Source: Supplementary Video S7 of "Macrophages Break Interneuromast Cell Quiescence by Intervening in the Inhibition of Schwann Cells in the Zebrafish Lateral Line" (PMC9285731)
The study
The authors remove neuromasts, the sensory organs of the lateral line, from zebrafish larvae by tail fin amputation or by metronidazole, which kills cells expressing nitroreductase. They then follow the remaining lateral line cells, the Schwann cells and immune cells.

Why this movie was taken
To look in depth at where macrophages lie relative to interneuromast cells (INCs, the cells linking neuromasts) and the underlying Schwann cells. It is a single-panel, three-dimensional pseudocolor surface reconstruction whose viewpoint and magnification change. Macrophages are red (mpeg1:mCherry). INCs and Schwann cells are both green; the caption places INCs on the left and Schwann cells on the right. The text links it to light-sheet recordings of metronidazole-treated larvae from Tg(mpeg1:mCherry;FoxD3:GFP) crossed with Tg(-8.0cldnb:NTR-hKikGR);Et(HG7L), but the caption does not give genotype, stage or interval. The printed clock runs from 0 to about 13.3 s; it may not be biological time, as related recordings used 5 min intervals. No scale bar is seen in the first or last frame.

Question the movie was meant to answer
Where are macrophages positioned relative to INCs and Schwann cells, and does this differ among macrophages?

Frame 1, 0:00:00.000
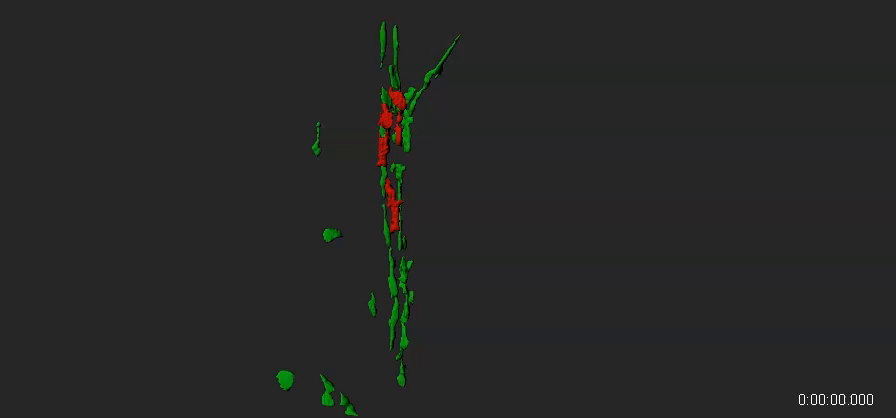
The lateral line senses water movement through neuromasts, which are strung together by thin chains of interneuromast cells (INCs) lying just over the lateral line nerve and its Schwann cells. In other work, INCs act as quiescent progenitors that can rebuild a lost neuromast, and Schwann cells hold them back, partly through ErbB signalling. Macrophages clear dying cells and could also influence this pairing, so the experiment asks which partner they lie against after neuromast loss, probably here by nitroreductase and metronidazole.

At the start, both tissues persist as two closely parallel strands of elongated cells; by the caption, INCs form the left strand and Schwann cells the right. An oblique process leaves the Schwann side, probably along a nerve branch. Breaks in both strands may be real gaps or dim stretches lost in surface rendering.

The mpeg1:mCherry macrophages are confined to one stretch. Several cluster where the strands nearly touch, some overlying the INC strand and others nearer the Schwann cells. Another, stretched lengthwise, lies in the narrow space between strands and extends a short protrusion toward the Schwann side. This elongation suggests that the strands guide or confine them, but a single viewpoint cannot separate contact from overlap in depth.

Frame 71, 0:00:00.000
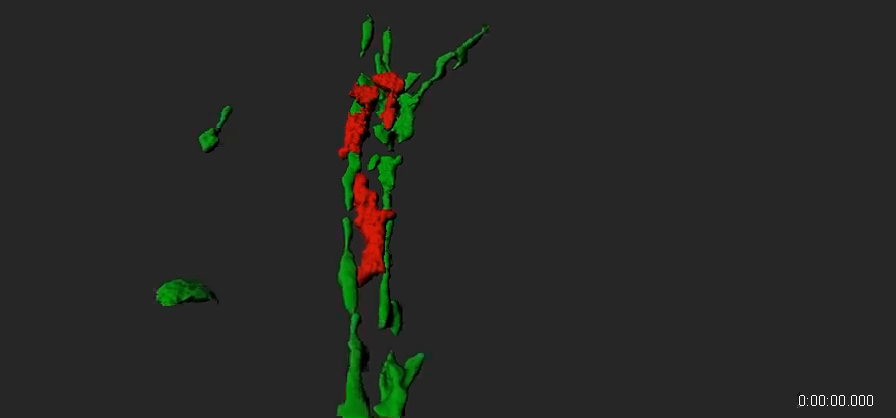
The macrophages have not moved: the clock stays at zero while the same moment is enlarged and tilted, so this interval adds depth information about where they sit. The tilt separates the INC and Schwann strands more clearly, and the macrophages now fall into different positions, so the earlier "cluster" is better read as two groups.

On the INC side, macrophages lie in line with the strand, the lower one meeting an INC end to end. They either cover INCs or occupy a break in the chain. A slimmer macrophage portion sits among the Schwann cells near the oblique branch. The large elongated macrophage still spans the space between strands, its upper part beside an INC and its side protrusion reaching across a Schwann process.

That this arrangement survives the tilt strengthens the case for real proximity to both partners. Such a macrophage could probably sample or separate them, but a surface model cannot prove membrane contact or function.

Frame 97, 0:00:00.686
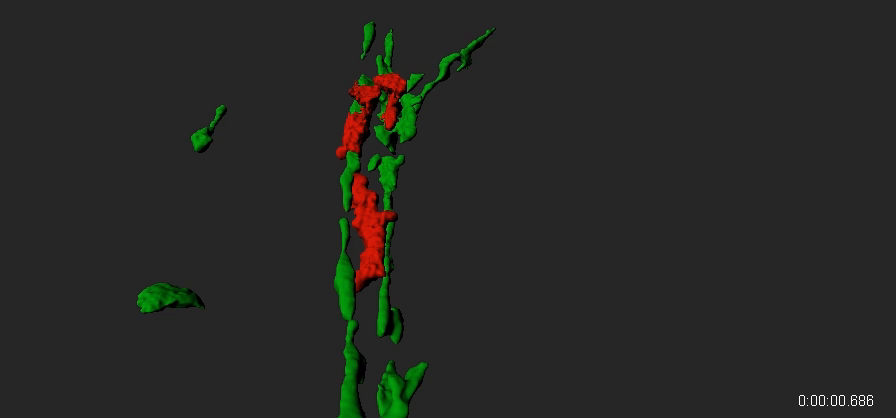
The macrophages hold their positions and shapes: each keeps its outline and its neighbours while the clock starts to run, and what changes is a further slight tilt that settles before the interval ends. The data do not show whether the clock is biological time. If it counted real seconds, stillness would be expected, since macrophages usually crawl only micrometres per minute, so this says nothing about whether they are parked here or just passing.

The tilt again tests depth. The two isolated labelled bodies away from the line slide outward relative to the strands, so they lie at a different depth and are probably not part of the INC chain; their identity is unknown. The large macrophage, by contrast, shifts with the strands, staying between them with its side protrusion still over the thin Schwann process. That supports its lying at a similar depth to both tissues, although so small a rotation cannot establish contact.

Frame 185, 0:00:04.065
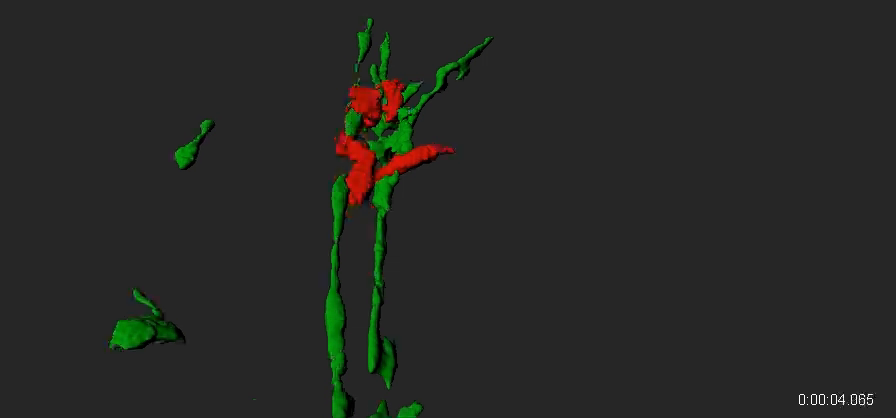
The large macrophage pulls back along the channel and reaches out through the Schwann side, while the strands stay in place. At clock 1 it stretches up to meet the INC-side group; from 2 to 4 its lower end climbs, giving up most of one INC length and leaving a continuous thin Schwann process and INCs with no visible damage. The changes come in single steps as the clock passes 1, 2, 3 and 4, with nothing moving between, so each whole number is probably one recorded time point and the real interval is unknown.

From 2, an arm lengthens through the gap between Schwann cells until it projects well beyond them. By 4 the channel portion has lost over a third of its outline, yet arm and channel together match the starting size. That favours one cell crossing from one partner to the other over a newcomer, although the total dips at 3.

On the INC side, the upper macrophage branches, then compacts, exposing an INC body it had partly covered. Two INCs whose tips stood apart beside the large macrophage meet by 3, and another break opens lower down at 1, away from any macrophage, and closes at 2. Gaps in the chain can therefore be brief and need no macrophage; thin links may shift or drop below the surface threshold. Engulfment is not visible.

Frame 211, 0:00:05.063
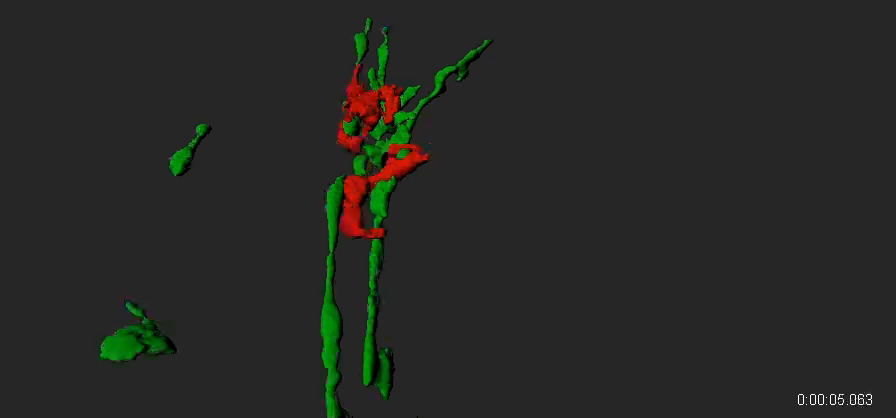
The macrophages are probing in both directions along the line rather than leaving it. In one step, as the clock reaches 5, the large macrophage pushes its lower end back down the space between strands, partly reoccupying what it had given up, and sends a thin process sideways across the Schwann strand. The earlier retreat was therefore a reversible shape change, not a departure.

The outer arm shortens and forks around a small Schwann-side piece, its base still meeting the large macrophage. That favours one cell reaching both tissues over a newcomer.

Higher up, the macrophage material parts, exposing a small rounded body in line with the INCs. Its upper portion now joins the upper macrophage, nearly ringing another INC body and extending a fine process up to the next INC. These may be two cells that had been touching, since surface rendering merges neighbours. The ringing could be close inspection or early engulfment, but the enclosed body remains visible and both strands hold their shape, so sampling is the safer reading.

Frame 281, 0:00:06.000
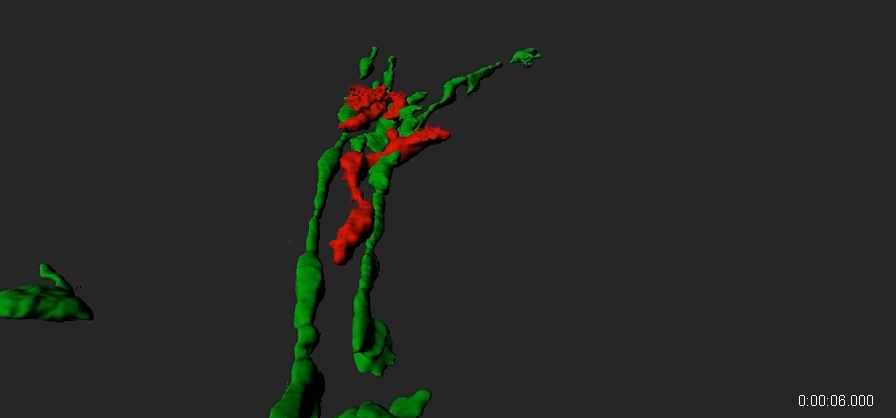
The large macrophage is extending along the channel between the strands, moving away from the upper group. Its lower end advances about two-thirds of an INC length beyond where it stood at 5, and its bulk shifts into a lobe joined to the upper part by a thin neck. This looks like a cell pushing forward while its rear stays anchored, although two touching macrophages remain possible. The sideways process is gone, probably withdrawn or absorbed into the lobe, while the outer arm persists but no longer forks visibly.

All of this appears in one jump as the clock reaches 6; the clock then stops and the view tilts, so the cells are seen here at a single recorded time point from several angles. Through the tilt, the lobe's upper part stays against the Schwann strand while a gap separates it from the INCs, so this portion probably lies closer to Schwann cells. Higher up, the process toward the next INC is no longer visible, and both strands remain in place.

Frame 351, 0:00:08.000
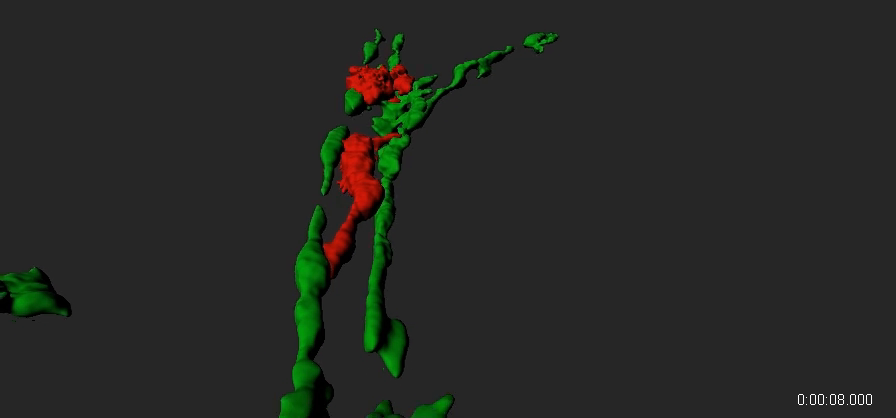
The large macrophage's channel portion collapses and then fills again. At clock 7 it loses the lower lobe and thin neck, leaving a short stub beside the upper INC, while the outer arm shortens. At 8 the arm shrinks to a thin process ending at the Schwann cells, and the channel portion grows about threefold in outline and sends a tapered extension down to an INC body. Material may have passed from the arm through the Schwann strand, but the arm gives up far less outline than the channel gains, so that alone does not explain it. A compact cell may have spread, the lobe may have been a separate cell that left and returned, or dim parts may have dropped out of the surface at 7.

The thin INC link alongside the swollen macrophage is interrupted again, with tapered ends facing each other. This is the junction that stood open at the start beside the same macrophage and had joined by 3. The macrophage might push the link aside when it fills this stretch, but a gap that opens and closes argues against severing, and a thin process falling below the surface threshold would look the same. Higher up, the ringed INC body is largely uncovered and still present, which argues against its engulfment.

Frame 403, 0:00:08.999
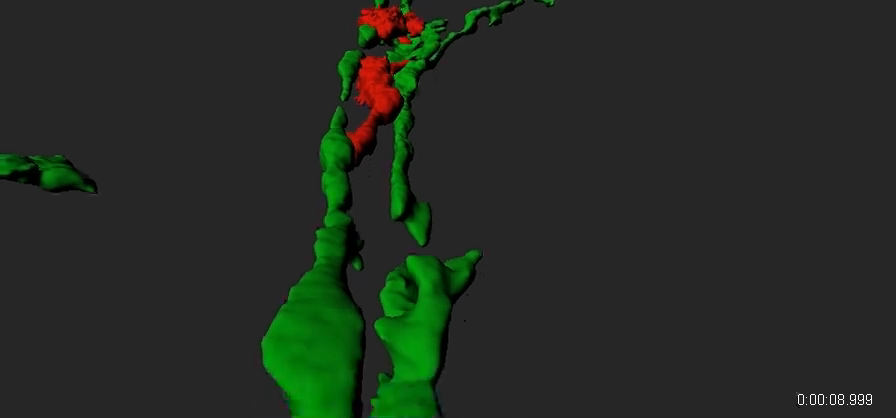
The macrophages hold one arrangement here: no cell changes shape while the clock runs from 8 to almost 9, which fits a single recorded time point being held while the view swings to look along the line. The stillness is therefore not evidence of parking.

The new angle supports the large macrophage bridging both tissues. Its swollen body stays beside the Schwann strand and its tapered extension still meets the same INC body, so the apparent INC meeting is less likely to be chance overlap in depth. True membrane contact remains unproven.

The nearer stretch of both strands, enlarged by perspective, carries no visible macrophages, so they gather locally rather than coating the line. The Schwann strand is also interrupted there, between a tapered end and a looped, branching piece. Since a break can appear with no macrophage beside it, the interrupted INC link is weaker evidence for severing; dim, thin processes lost in rendering could explain both.

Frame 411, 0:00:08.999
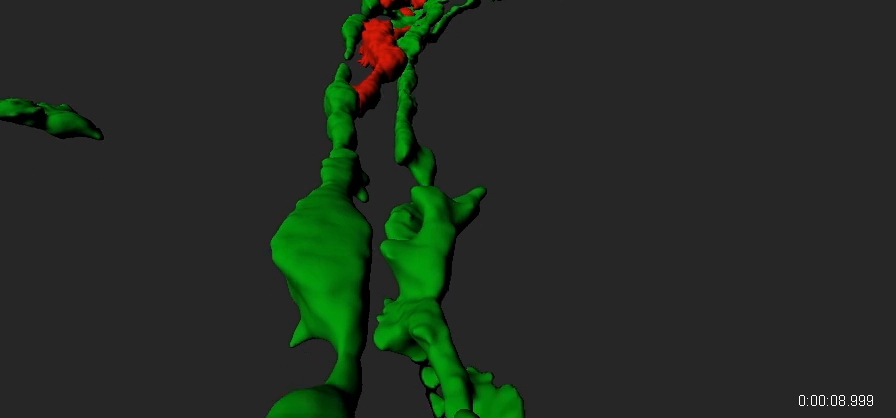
The cells themselves do nothing new here: the clock stays at 8.999 and every body keeps its shape while the view swings further along the line, so only the anatomy is new.

The INC chain continues past the macrophage zone as broad bodies joined by a narrow neck, one carrying a short side spur. This fits elongated cells linked by thin bridges, although perspective exaggerates the nearest body and the surface may merge several INCs, so its bulk is not evidence of growth or a forming neuromast. The Schwann side is more irregular, folded and branching, as expected for glia wrapping a nerve and its branches, and it veers away from the INCs. No macrophage appears on this added stretch, strengthening the case for local gathering.

The Schwann break I described last time now closes in projection. Lengths along the line are foreshortened, so this does not prove continuity, but that break becomes weaker evidence about the interrupted INC link.

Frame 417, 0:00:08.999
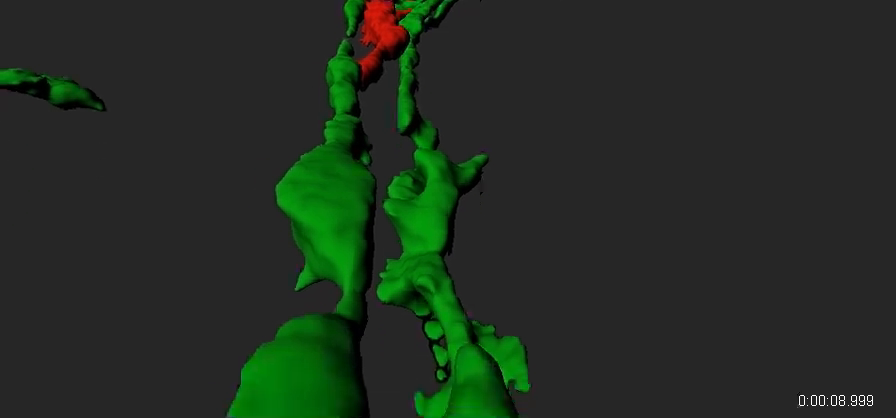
The cells do nothing new: the clock is still held at 8.999, and macrophages, INCs and Schwann cells keep their shapes while the view tips a little further along the line. The stillness says nothing about macrophage behaviour.

The tilt does bring more of both tissues into view. The INC chain continues into another broad body beyond the narrow neck, so thick portions joined by thin links recur along it. The neck looks shorter only because this nearer body comes to cover it. The Schwann side breaks into a thick process, a row of small separate pieces and a sheet-like flap, which could be thin glial wrapping only partly captured by the surface, or pieces of several cells; fragmentation by injury cannot be inferred.

The two tissues stay separated by a narrow channel here with no macrophage in it. An open channel is therefore not always occupied, but one held time point cannot show whether something keeps macrophages farther along or they have simply not come this way.

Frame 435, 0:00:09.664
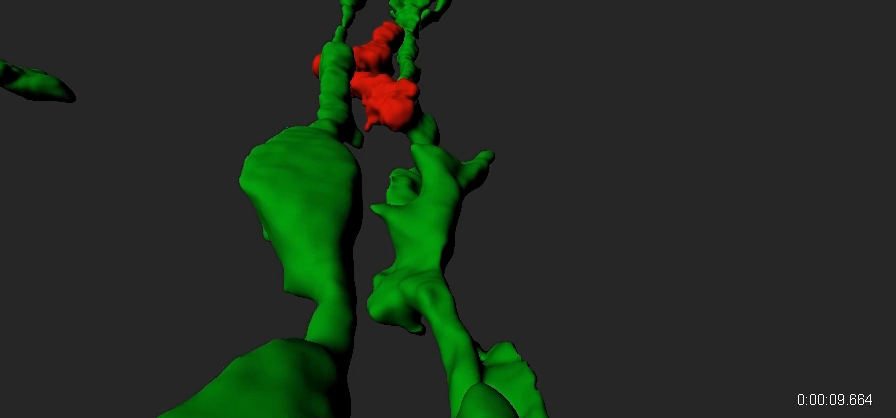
The large macrophage has moved along the channel toward the stretch that was empty, and its rear has moved too. In one step, as the clock reaches 9, the swollen body beside the upper INC junction and its tapered extension are gone. In their place a broad lobe lies across the thin Schwann process, with short points at its front and knobby material trailing behind it beside the next INC down. The whole cell has therefore probably crept forward rather than only stretching from an anchored rear, although two touching macrophages would look similar. Foreshortening hides the true distance. A small piece also appears on the outer side of the INC strand, perhaps an arm wrapped behind it or another macrophage. The arrangement then holds until 9.664, as expected for one recorded time point.

Now that the macrophage has moved on, the interrupted INC link beside its old position again appears joined, weakening the case for severing.

Away from any macrophage, the INC spur and the row of small Schwann pieces vanish, while the INC neck looks thicker. These may be living processes remodelling or threshold changes in the surface, and they are not evidence of injury.

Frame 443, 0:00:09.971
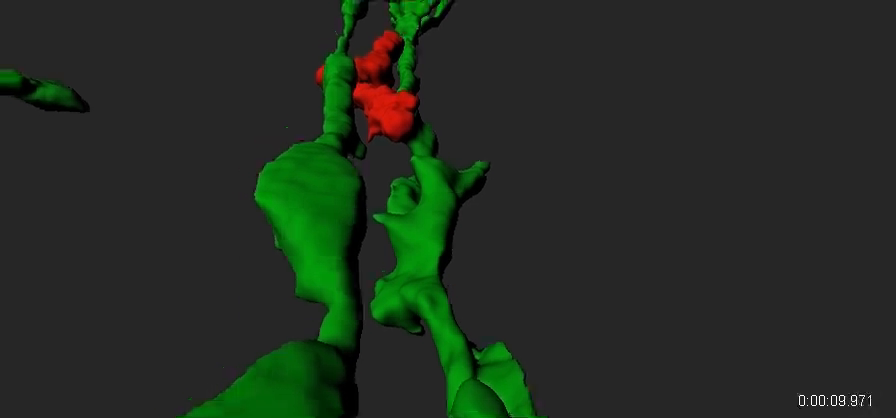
The macrophages, INCs and Schwann cells do nothing new here: every outline is kept as the clock runs from 9.664 to 9.971 and the view begins to swing back. That fits the recorded time point at 9 still being held, so the stillness says nothing about whether the large macrophage has stopped advancing.

Through this small swing, the macrophage's broad lobe stays across the thin Schwann process while its upper material stays beside the INC strand, and the small piece still shows on the INC strand's outer side. This is consistent with one cell bridging both tissues, but the rotation is too slight to test contact or to show whether that outer piece joins it. The lobe still stops short of the broad INC body, leaving the channel there empty. The nearest INCs look slightly narrower only because the viewpoint moved, so they are not shrinking.

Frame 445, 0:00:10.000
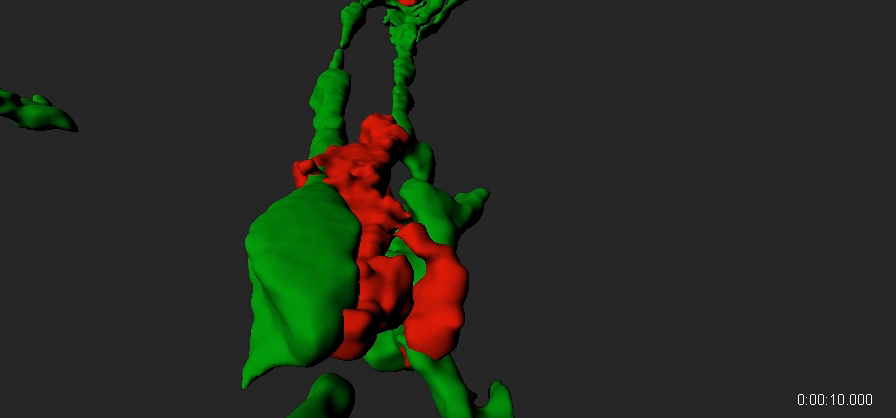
Macrophages now occupy the stretch of channel that was empty. In a single step, as the clock reaches 10, knobby macrophage material runs down from the earlier lobe along the broad INC body's inner side, while a smoother, elongated body lies over the Schwann strand and nearly meets it at a narrow tip. The rear has moved as well, leaving the channel beside the upper half of the narrower INC above. Perspective enlarges these nearer parts; allowing roughly for it, the outline grows less than twofold, a smaller change than the large macrophage's channel portion made between 7 and 8. The same cell could therefore have advanced and spread, and a second cell is possible but not required. One macrophage portion lies along INCs and another along Schwann cells, though contact remains unproven. This stretch, bare until now, was therefore only not yet visited.

The neck below the broad INC body is gone, leaving a tapered corner and a gap before the next INC. Macrophage pressure, INC retraction or surface-threshold loss could explain this; an earlier break appeared to rejoin, so severing is unproven. The small piece on the INC's outer side is now a curled arm near the main mass, favouring a process wrapping the chain.

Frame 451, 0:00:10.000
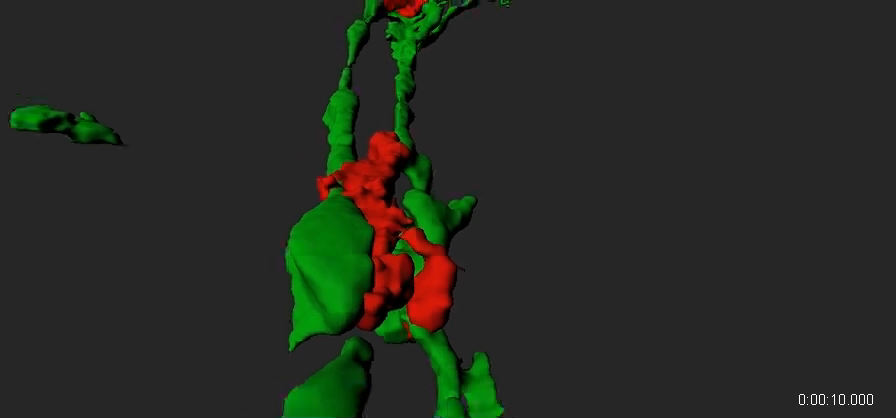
The macrophages do nothing new here: the clock is held at 10 and each cell keeps its shape while the view draws back and turns slightly, so the apparent shrinking of the broad INC body is perspective, not retraction.

The wider view brings in more macrophage material where the strands converge farther up, well separated from the mass in the lower channel. This is the upper group's site, so those macrophages have stayed while the large one has left: the channel where it lay, retracted and swelled is now bare. That fits one macrophage travelling along the line past others that remain, although cells were not tracked between time points.

In the lower stretch, the knobby portion stays along the INC's inner side and the smooth body stays over the Schwann strand, with Schwann material visible between them. Their narrow near-meeting point persists, so they could be two cells with different partners or one cell joined by a thin bridge. The gap before the next INC also persists, making simple overlap less likely, but lost thin signal remains possible.

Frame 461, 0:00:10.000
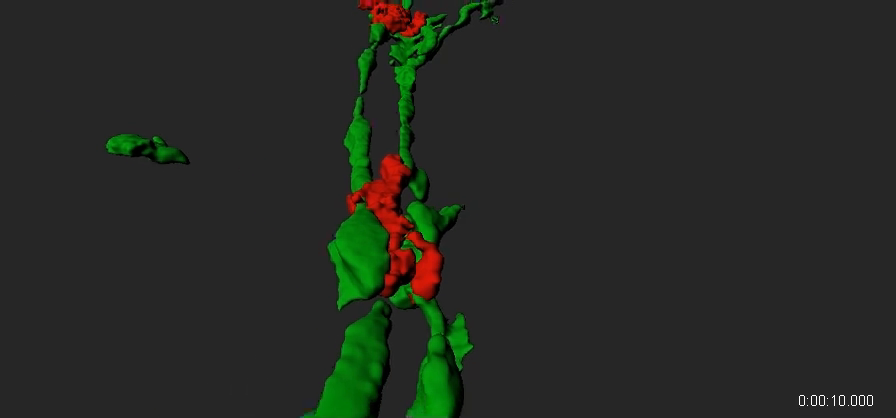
The macrophages, INCs and Schwann cells do nothing new here: the clock stays at 10 and every outline is kept while the view draws back, so this interval only adds context.

More of the upper macrophage material appears, spanning the INC strand and the Schwann cells near the oblique branch. Between it and the lower group, both strands run bare, so macrophages occupy at least two separate sites rather than forming a continuous coat. Nearer the viewer, a long, tapered INC and a swollen Schwann portion with a sheet-like flap also carry none.

That INC narrows to a tip pointing toward the lower end of the knobby macrophage portion, across the remaining gap. A broken or very thin link would both look like this. The smooth macrophage body bridges the upper and lower Schwann segments, so it may hide a continuous strand or fill a break.

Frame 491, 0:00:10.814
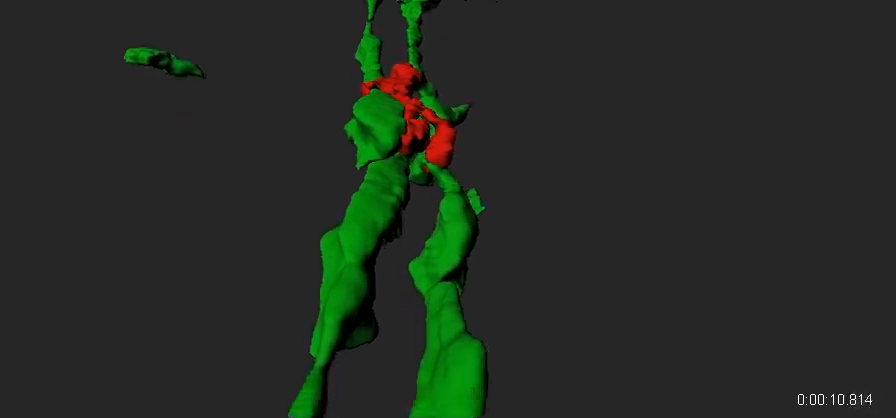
The macrophages, INCs and Schwann cells still do nothing new: the clock runs toward 11, yet every cell keeps its shape while the view tips along the line, as expected if the recorded time point at 10 is being held.

The turn reveals the next INC as a long, lobed mass that narrows to a thin link at its far end, repeating the thick-and-thin pattern of the chain; several INCs may be merged in it. Beside it, the Schwann strand runs as swollen portions joined at constrictions, with no obvious break. Neither carries a visible macrophage, so the lower macrophage group ends near the junction between the two INC masses.

The gap at that junction nearly closes as the view turns. Foreshortening can hide a real break, so continuity is unproven, but the gap's earlier persistence now says less about damage. The knobby macrophage portion stays beside the INC and the smooth one over the Schwann strand, supporting their different positions, though not contact.

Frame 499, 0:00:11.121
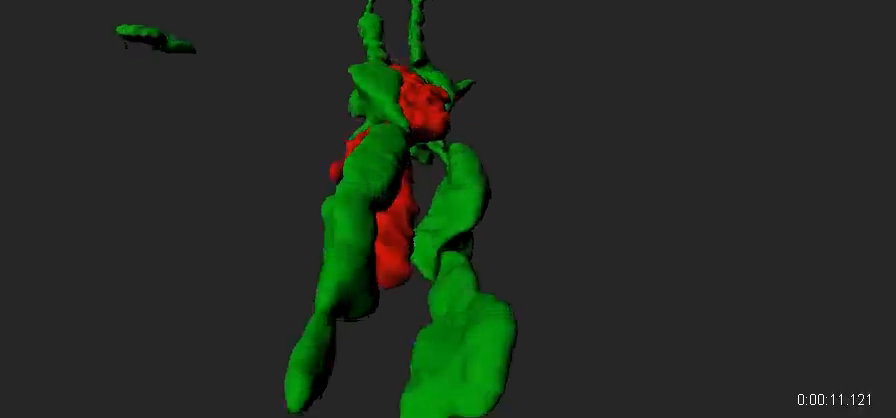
Macrophages have pushed on down the channel, past the INC junction where I said their lower group ended. In one step, as the clock reaches 11, a long, smooth macrophage body lies along the inner side of the next INC mass, while small macrophage pieces emerge on that INC's outer side. These could be arms of one cell passing behind the chain, or separate cells.

The smooth body over the Schwann strand is gone in the same step, leaving a compact, knobby mass higher up between the broad INC and the Schwann cells. The smooth cell has probably moved down and across toward the INC side, so a macrophage's partner may be temporary; without intermediate time points, its identity is uncertain.

Where it lay, the Schwann strand shows only thin, fragmentary links, so it may have covered a thin stretch, though threshold loss could look alike. The INC masses still meet despite this traffic, further weakening the case for severing.

